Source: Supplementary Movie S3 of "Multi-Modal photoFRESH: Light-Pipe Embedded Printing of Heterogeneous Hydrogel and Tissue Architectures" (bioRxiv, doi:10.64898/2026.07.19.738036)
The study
The authors develop a 3D bioprinting method in which light from a fibre-optic tip crosslinks a gelatin methacryloyl (GelMA) support bath layer by layer. Print speed sets how much light is delivered. Printed scaffolds are placed in PDMS molds with two posts and seeded with mouse C2C12 myoblasts in a collagen gel, which are then differentiated into skeletal muscle.

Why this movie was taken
It is part of the functional testing of the muscle constructs. It shows one construct with a bipennate scaffold (parallel filaments at ±45°) printed at 25 mm/min; a companion movie shows the 35 mm/min version. The image is a single greyscale panel of calcium fluorescence, brighter when calcium rises; the indicator is not named in the text available. A label at top left gives the condition: "Spontaneous" (no pacing) or the field stimulation frequency (1, 5, 10 or 20 Hz). Scale bar 500 µm. No clock is printed, and frame interval and culture day are not stated for this movie.

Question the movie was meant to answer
How does the calcium signal in the construct behave without pacing and under electrical field stimulation at different frequencies?

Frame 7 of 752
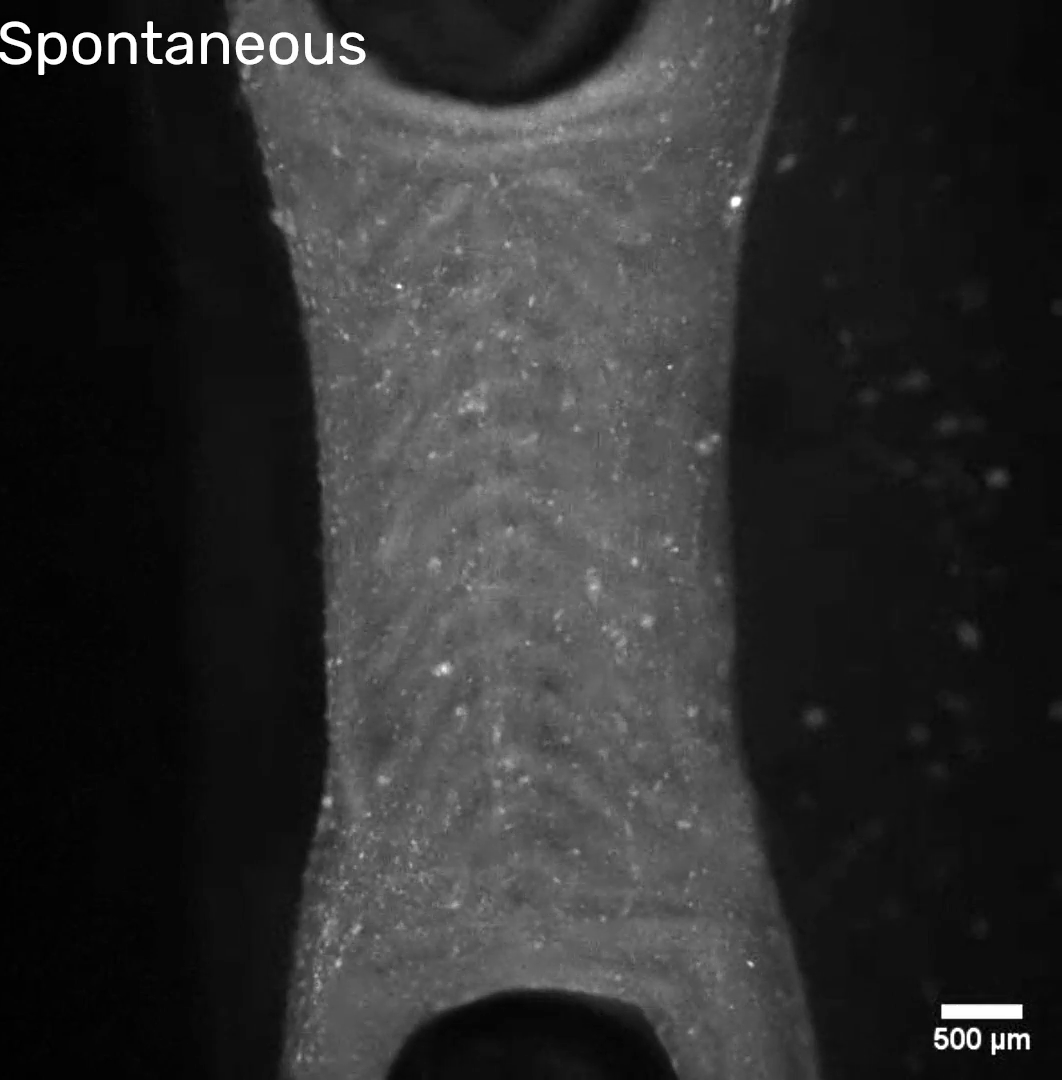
The construct is a strip of engineered skeletal muscle: C2C12 cells in collagen, molded over a printed GelMA scaffold and held between two posts. It narrows between the posts, as expected when cells pull on and compact collagen against fixed anchors. Faint oblique bands meet near the midline in a chevron, matching the ±45° bipennate scaffold, and curved bands wrap the posts; probably cells follow these paths, though single myotubes cannot be resolved.

In differentiated myotubes, an action potential activates Cav1.1 in the membrane, which opens RyR1 and releases calcium from the sarcoplasmic reticulum. Calcium triggers contraction, then SERCA pumps it back. Mature skeletal fibres, unlike heart cells, are not electrically coupled, so tissue-wide synchrony normally needs a shared trigger, here the field pulse. Raising the rate from 1 to 20 Hz will test whether calcium clears between pulses or the transients fuse, as in tetanus.

Now, unpaced, the tissue appears to be at or near rest: its signal is dim and fairly even, with no bright fibre or region standing out. The scattered bright points may be rounded, stressed or dying cells with high calcium, or dye-laden debris. One frame cannot tell whether any are firing spontaneously, and resting calcium cannot be separated from background fluorescence.

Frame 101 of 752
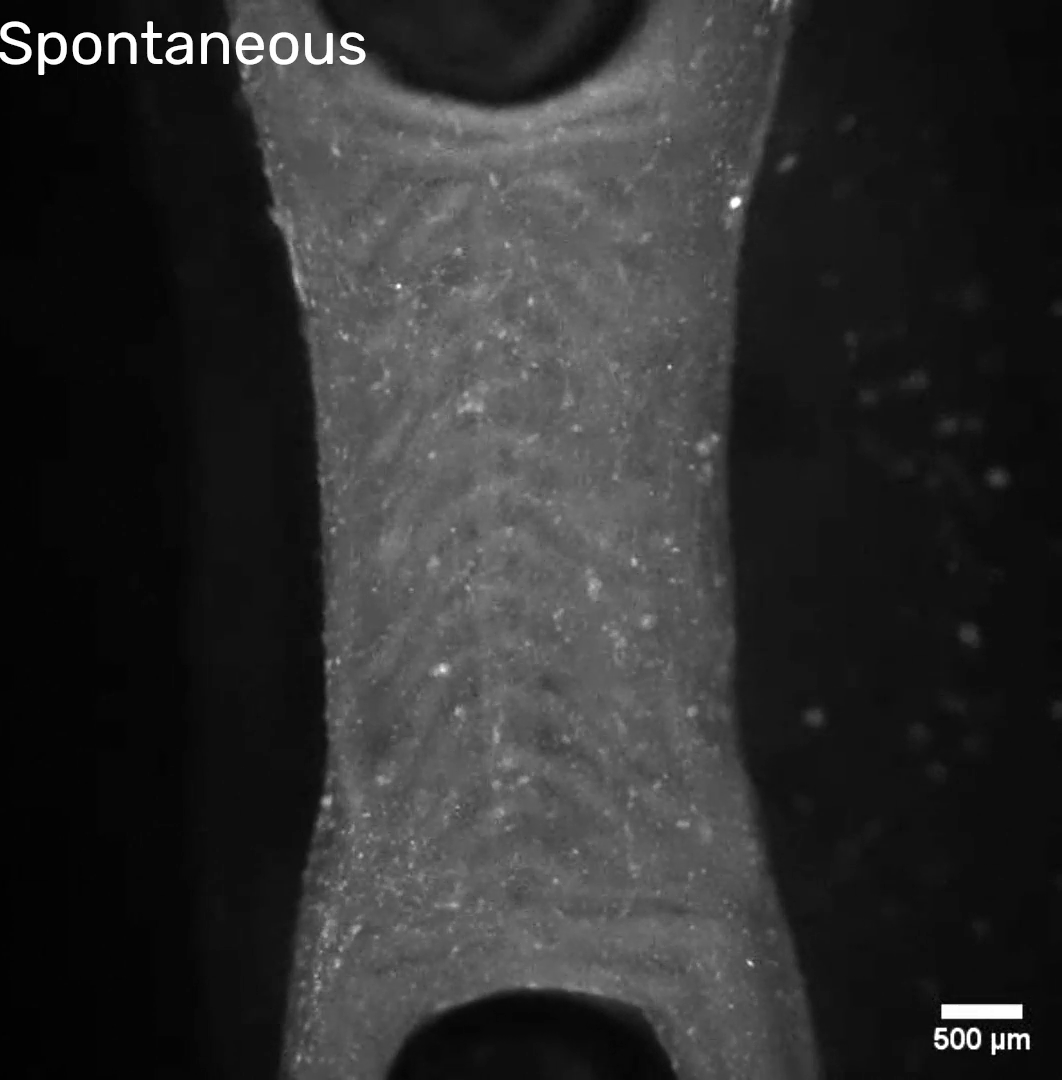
Without pacing, muscle cells along both free edges fire repeatedly on their own, while resolvable interior cells stay quiet. The right margin is the most active: a narrow band about 3 mm long brightens together and falls back within two to four frames, some 14 times by now, at intervals of mostly four to ten frames. Sometimes one half of this band leads the other by about two frames. On the left margin, two neighbouring strips near the upper post, each about 0.4 mm long, fire as well: the one closer to the post only about every 12 frames (37, 51, 63, 75, 87 and now 101), its neighbour about twice as often.

Repeated return to baseline fits calcium release and reuptake in living myotubes, rather than dying cells, whose calcium would stay high. The trigger is probably spontaneous membrane depolarization. A 3 mm band firing together suggests long, end-to-end or coupled myotubes; differentiating C2C12 cells can form functional gap junctions (PMC5457768), though a shared mechanical pull is possible.

These releases produce force: with the margin firing, the middle of the tissue jerks sideways by up to about 30 µm and returns, while debris outside stays put. Most scattered bright points persist throughout, so they are not firing cells.

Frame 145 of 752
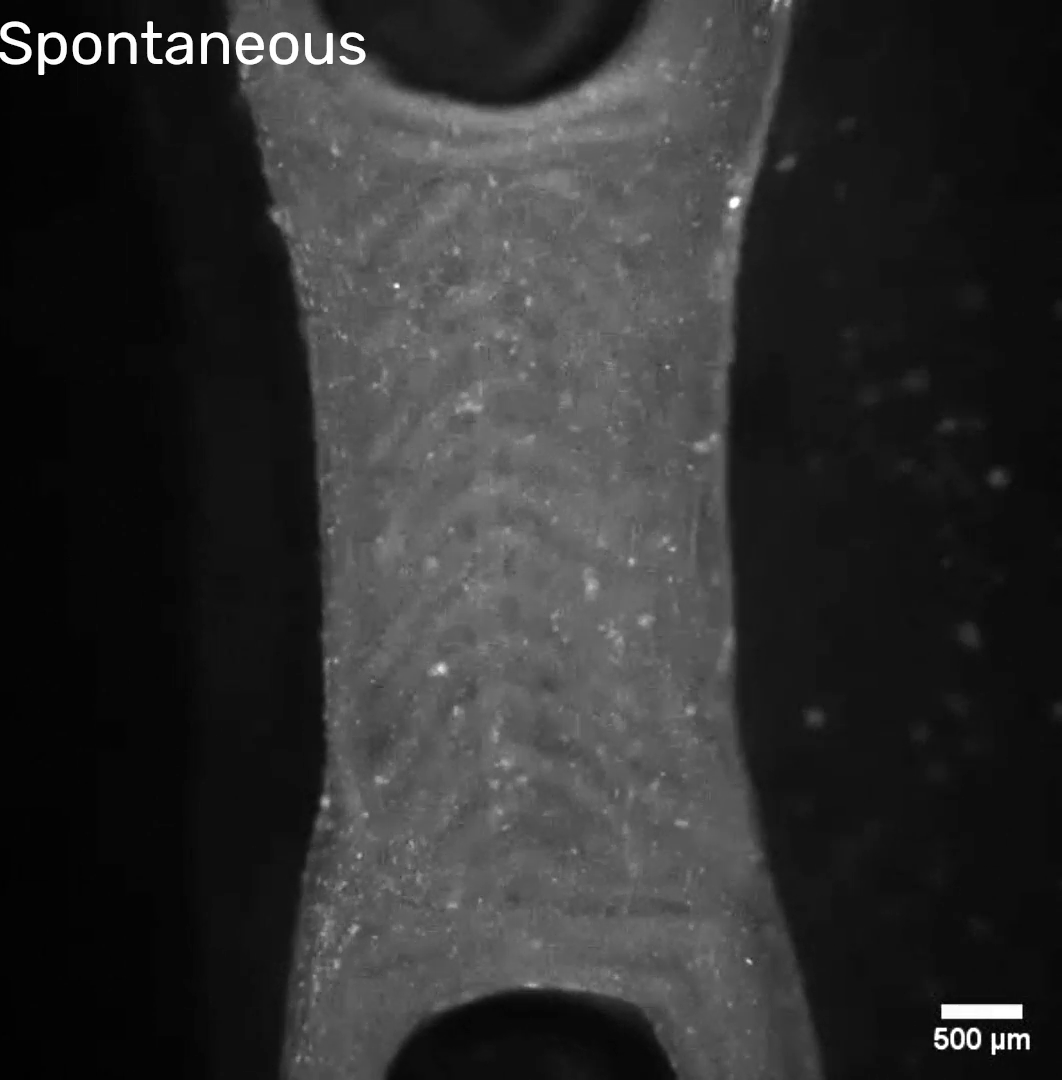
The spontaneous firing continues as a steady rhythm in several separate groups of edge myotubes, while individual interior cells stay near rest. The right-margin band lights along some 3 mm at about 103, 109, 113, 121, 129, 133, 139 and 145, falling dark in between. On the left, the strip nearest the upper post fires at 101–103, 115 and 131, and its neighbour more often, for example at 105, 113, 123 and 139. The groups sometimes coincide and sometimes miss each other by a few frames, which suggests separate pacemakers that are weakly linked, electrically or mechanically, rather than one shared trigger.

The interior brightens only diffusely, by roughly 3–4%, with the margin events, perhaps from deeper cells or scattered light. Each larger event comes with a twitch: the middle and lower tissue shift sideways by about 15–35 µm and recover within a few frames, while debris outside stays still. Calcium release is therefore producing force before any pacing.

Edge cells may be more excitable because they get more oxygen and nutrients, or align better under tension there, but edge signals are also easier to see than deep ones.

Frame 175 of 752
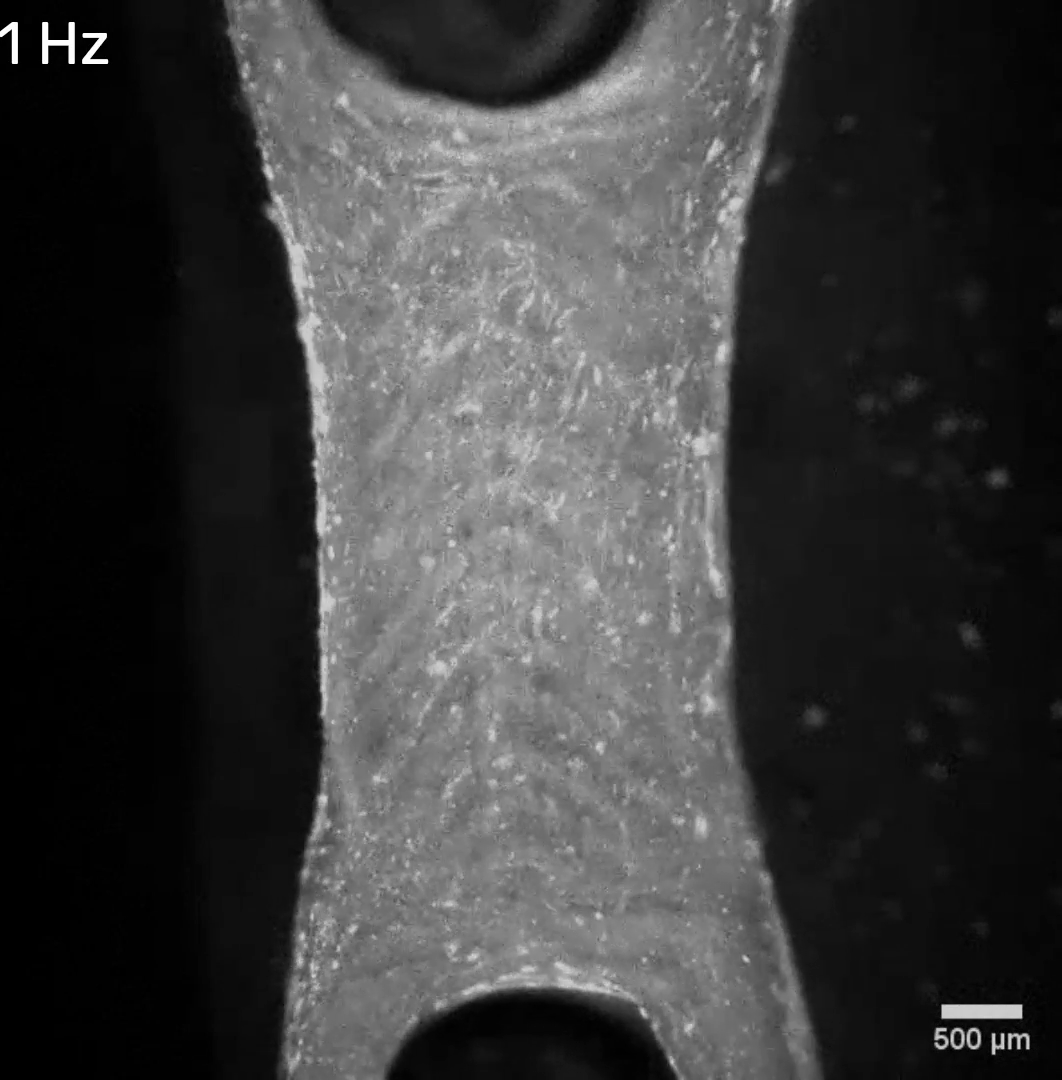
Under 1 Hz field stimulation, muscle cells across the construct now release calcium together. Before this first shared response the right-margin band is still firing by itself, for example at 161, 167 and 171, so spontaneous activity carries over into the paced clip while the interior stays fairly quiet. By 175 nearly the whole left margin, strips on the right, many short elongated interior cells and cells curving around the lower post are bright. The field probably depolarizes many membranes at once, giving the interior a trigger it lacked.

The interior therefore contains excitable cells that were mostly silent unpaced, so poor visibility at depth cannot fully explain the earlier edge bias; edge cells probably sit closer to threshold. The edges still respond most strongly, suggesting longer or better-aligned myotubes there. Some interior cells lie obliquely and others along the long axis, so alignment with the scaffold looks partial.

The clip fades in and its display scaling seems to differ, so the higher overall baseline is not evidence of raised resting calcium. The tissue twitches with the release: its lower part shifts roughly 14 µm toward the upper post. The fall after this response is still to come.

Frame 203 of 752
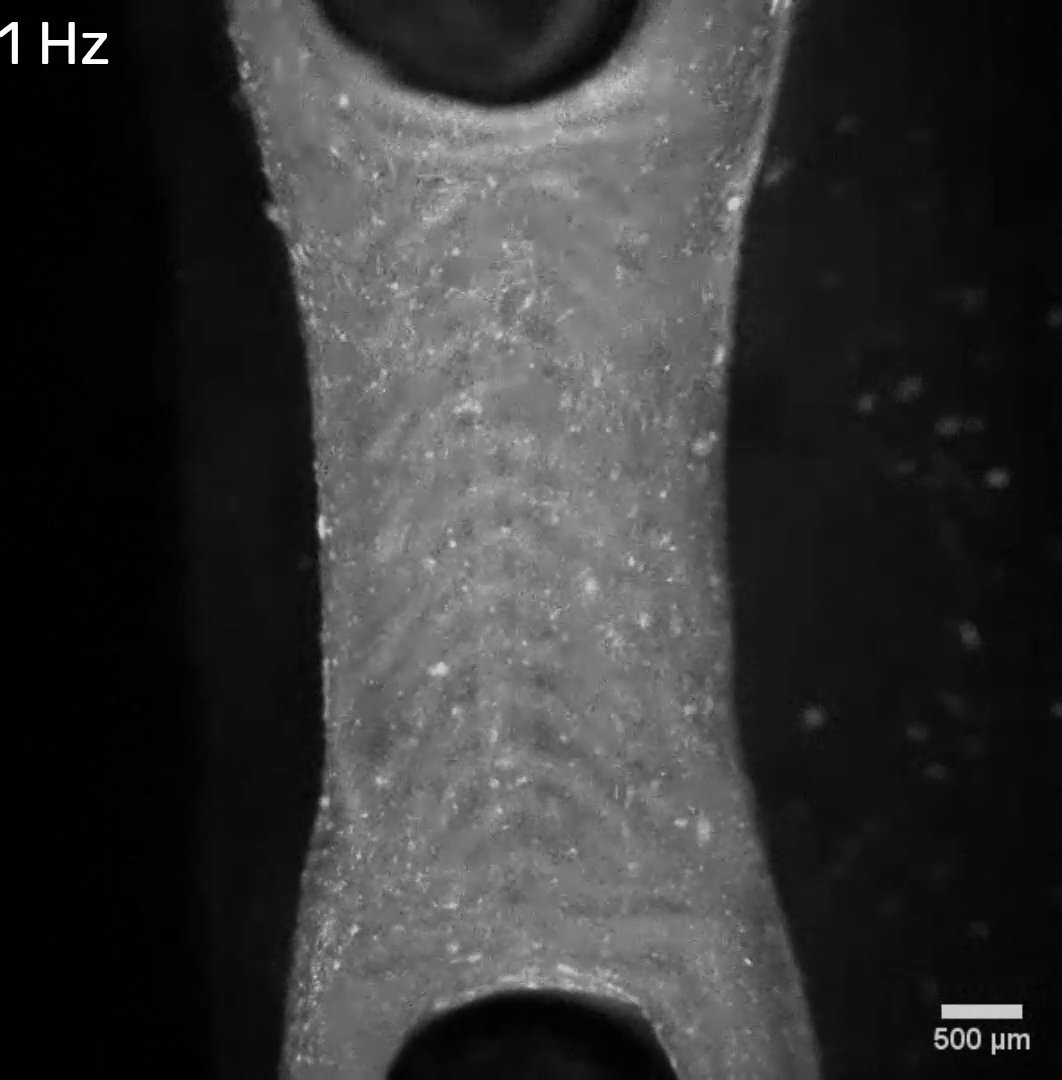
After the first pulse, the muscle cells clear the calcium they released together, but the right margin keeps firing on its own between pulses. The shared signal falls fast: four frames after 175, interior cells keep roughly 30% of their rise and the left margin roughly half, and by 183 the left margin holds about a quarter. Decay across the whole tissue fits SERCA returning calcium to the sarcoplasmic reticulum after RyR1 closes, with cytosolic buffers probably helping. The left-edge myotubes clear most slowly, perhaps because they released more.

The right-margin band has already dropped by 179, then lights again at 181, 185, 189, 195, 199 and 203, mostly in its upper half. These are new spontaneous releases rather than slow clearance, because each follows a dark frame. The bulk of the tissue stays quiet between them, so at 1 Hz its cells have ample time to recover.

The tissue relaxes from its pulse twitch within a few frames, though smaller sideways jerks accompany the right-margin firing. Bright points that persist through the cycle mark cells or debris not following the pulse.

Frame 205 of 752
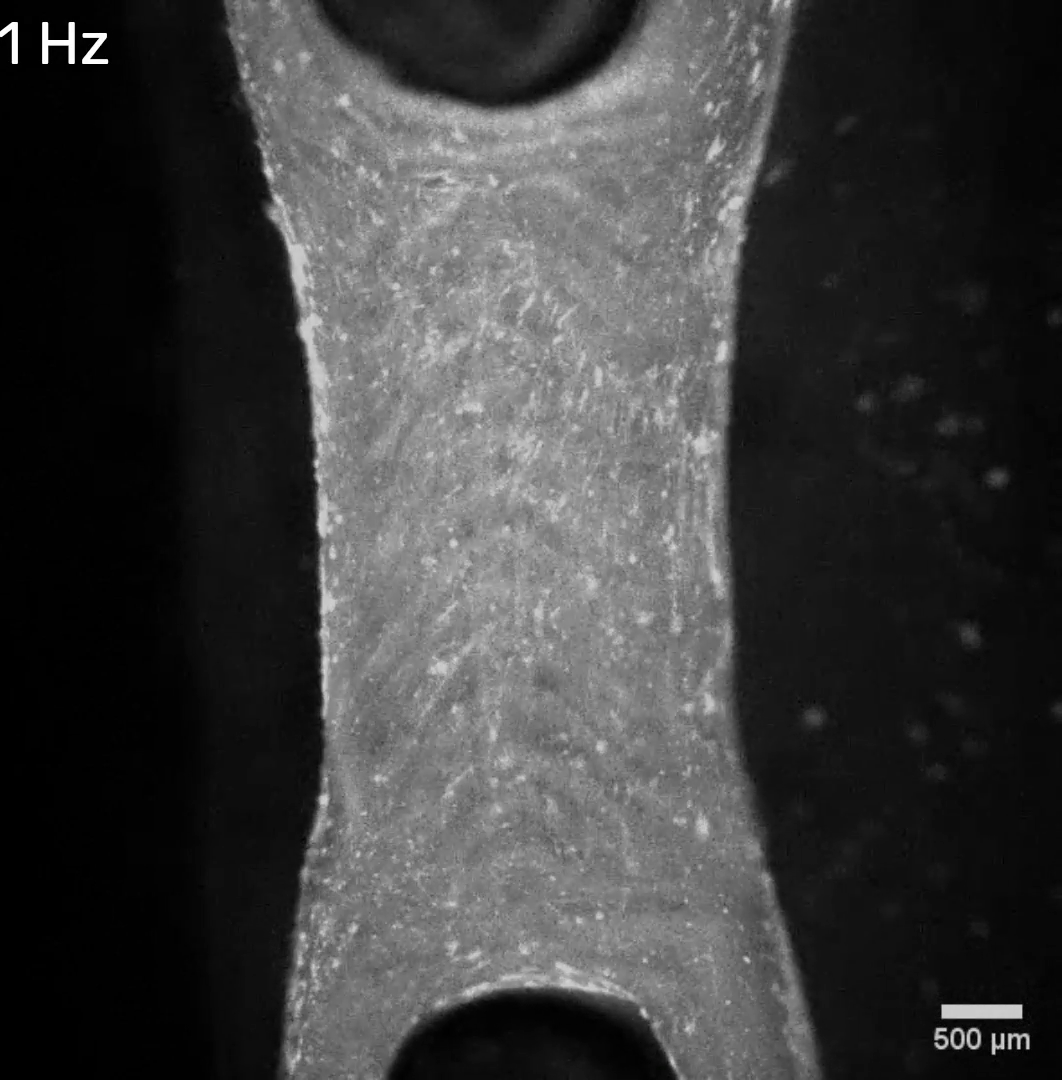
The muscle cells fire together again, a second shared calcium release that supports the field pulse as the trigger. At 203 the bulk is quiet, though the upper right margin is in the middle of one of its own spontaneous firings. By 205 the long edge strips and many elongated interior cells are bright. A rise this abrupt, with no wave crossing the tissue, fits each membrane being depolarized directly and RyR1 channels opening almost at once, rather than a signal passing from cell to cell.

The two responses are about 30 frames apart. If they follow consecutive 1 Hz pulses, playback is near 30 frames per second, so calcium rises within tens of milliseconds and mostly clears within a few hundred. On that scale the right margin's own firing, every four to six frames, would be about five to seven times per second.

The same regions respond again, including cells around the lower post, so their stores had refilled enough for another release. On the left, some interior cells lie obliquely along the scaffold bands, while strips near the right edge run lengthwise. The lower tissue again shifts about 12 µm toward the upper post, so the release is followed by a small twitch.

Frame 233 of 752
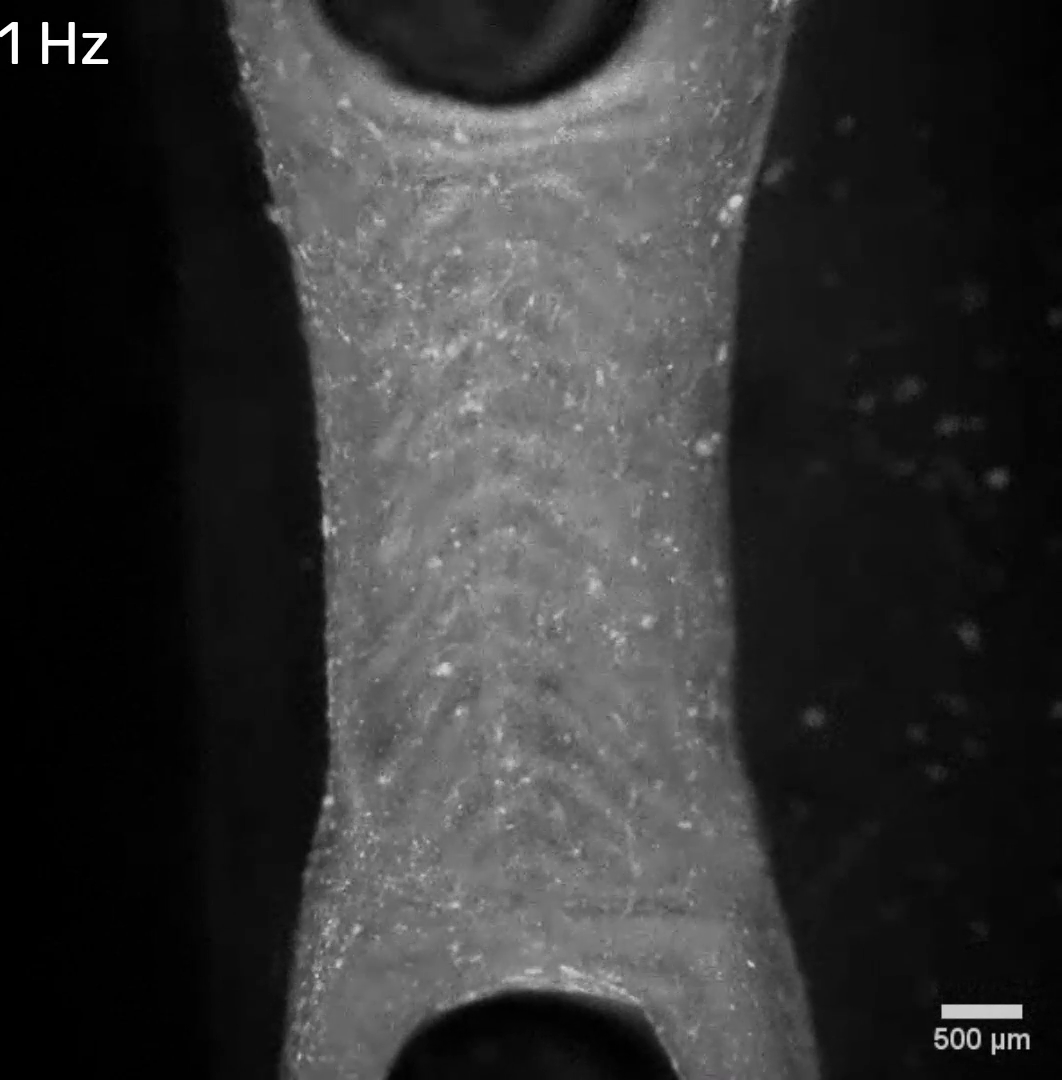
The muscle cells clear their second shared calcium release, and the spontaneous firing of the right margin now dies away. Four frames after 205, interior cells keep about 30% of their rise and the left margin still holds about half, so the left-edge myotubes again clear most slowly, perhaps through larger release or slower SERCA uptake.

The right margin does not lag: it falls by 209, then its upper part lights again at 211 and 215, more weakly at 221, 225 and 231, and is dark at 233. These separate rises are spontaneous releases that shrink through the interval. Pacing may be suppressing the local pacemaker, for example by inactivating sodium channels or lowering its store, but a drift unrelated to pacing is possible.

If playback is real time, most interior cells clear within about 200 ms, while left-edge strips keep some calcium for 250 ms or more. As the firing fades, the sideways jerks stop too and the tissue settles several micrometres toward the right margin, which suggests that the spontaneous twitches had kept it slightly tensed.

